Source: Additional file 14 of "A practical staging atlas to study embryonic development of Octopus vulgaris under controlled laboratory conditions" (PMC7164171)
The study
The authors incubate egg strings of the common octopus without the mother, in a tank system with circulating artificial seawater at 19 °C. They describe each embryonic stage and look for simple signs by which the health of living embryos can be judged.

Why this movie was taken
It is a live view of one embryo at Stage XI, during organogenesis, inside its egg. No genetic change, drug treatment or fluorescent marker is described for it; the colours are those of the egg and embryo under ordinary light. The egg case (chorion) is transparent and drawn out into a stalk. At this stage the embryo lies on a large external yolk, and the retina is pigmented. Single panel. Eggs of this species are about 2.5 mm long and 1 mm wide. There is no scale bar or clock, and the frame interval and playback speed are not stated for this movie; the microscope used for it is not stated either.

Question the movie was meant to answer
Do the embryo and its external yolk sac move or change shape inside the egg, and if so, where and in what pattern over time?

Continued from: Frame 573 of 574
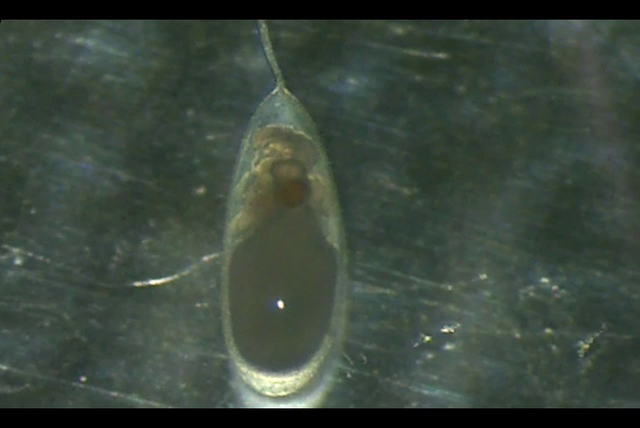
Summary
At Stage XI the embryo builds its organs from a yolk reserve larger than its body. In this study's own description a heartbeat is seen only from Stage XIV onwards, so the yolk sac is moving before the hearts do. In cephalopods generally, contractile cells in the yolk envelope are thought to move fluid at this time, and they probably drive what is seen here. From frame 1 to 128 the flank beside the larger arm swellings is slowly drawn in. At about 130 a notch appears abruptly below the arm crown on the opposite flank. A bulge of yolk then runs down that flank (about 155 to 230), presses into the end crescent (about 240 to 330, greatest near 290), and climbs the swelling flank to the arm crown (about 275 to 370). The sac then recovers slowly, and at about 565 the notch forms again.

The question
Yes, both move, and the pattern is a travelling deformation of the yolk sac. Taking the egg as 1 mm wide, the edge moves by about 30–40 µm, the middle of the sac narrows by about 45 µm near frame 290, and the far end advances by about 30 µm. The two flanks and the far end change in sequence, which a lean of the whole sac alone does not explain, although some lean is present. The eye shifts by about 30 µm and returns most of the way; the mantle moves about 10 µm toward the stalk and back. The two notches are about 435 frames apart, and late outlines match those one such interval earlier. Only one full wave is filmed, no complete ring is seen, and no time in seconds can be given without a frame interval.

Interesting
1. The wave starts abruptly at one place below the arm crown, twice. In the same study's sped-up film of a rotating Stage XI embryo, similar bulges pass from the arm crown to the far end again and again at nearly even intervals, so rhythmic waves are probably normal. Confidence is high that the outline travels, moderate that envelope contraction drives it. Calcium imaging of the envelope would show whether activity precedes the bulge and where it starts.

2. The swelling flank is drawn in slowly before the notch and released only when the bulge reaches it. This could be tone building up between waves, or the sac being pushed sideways. Confidence in the cause is low. Two perpendicular views, with width and length measured in both, would separate them.

3. The mantle and arm crown shift toward the stalk as the wave starts and settle as it moves away. Yolk or fluid may be pushed toward the body, which could help circulation before the hearts beat. Confidence is low. Tracer beads in the blood space would show whether fluid moves with each wave. Cilia, which may turn the embryo inside the egg, are a less likely cause here because the eye does not cross the body as it does in the rotation film; blocking muscle while checking that cilia still beat would test this.

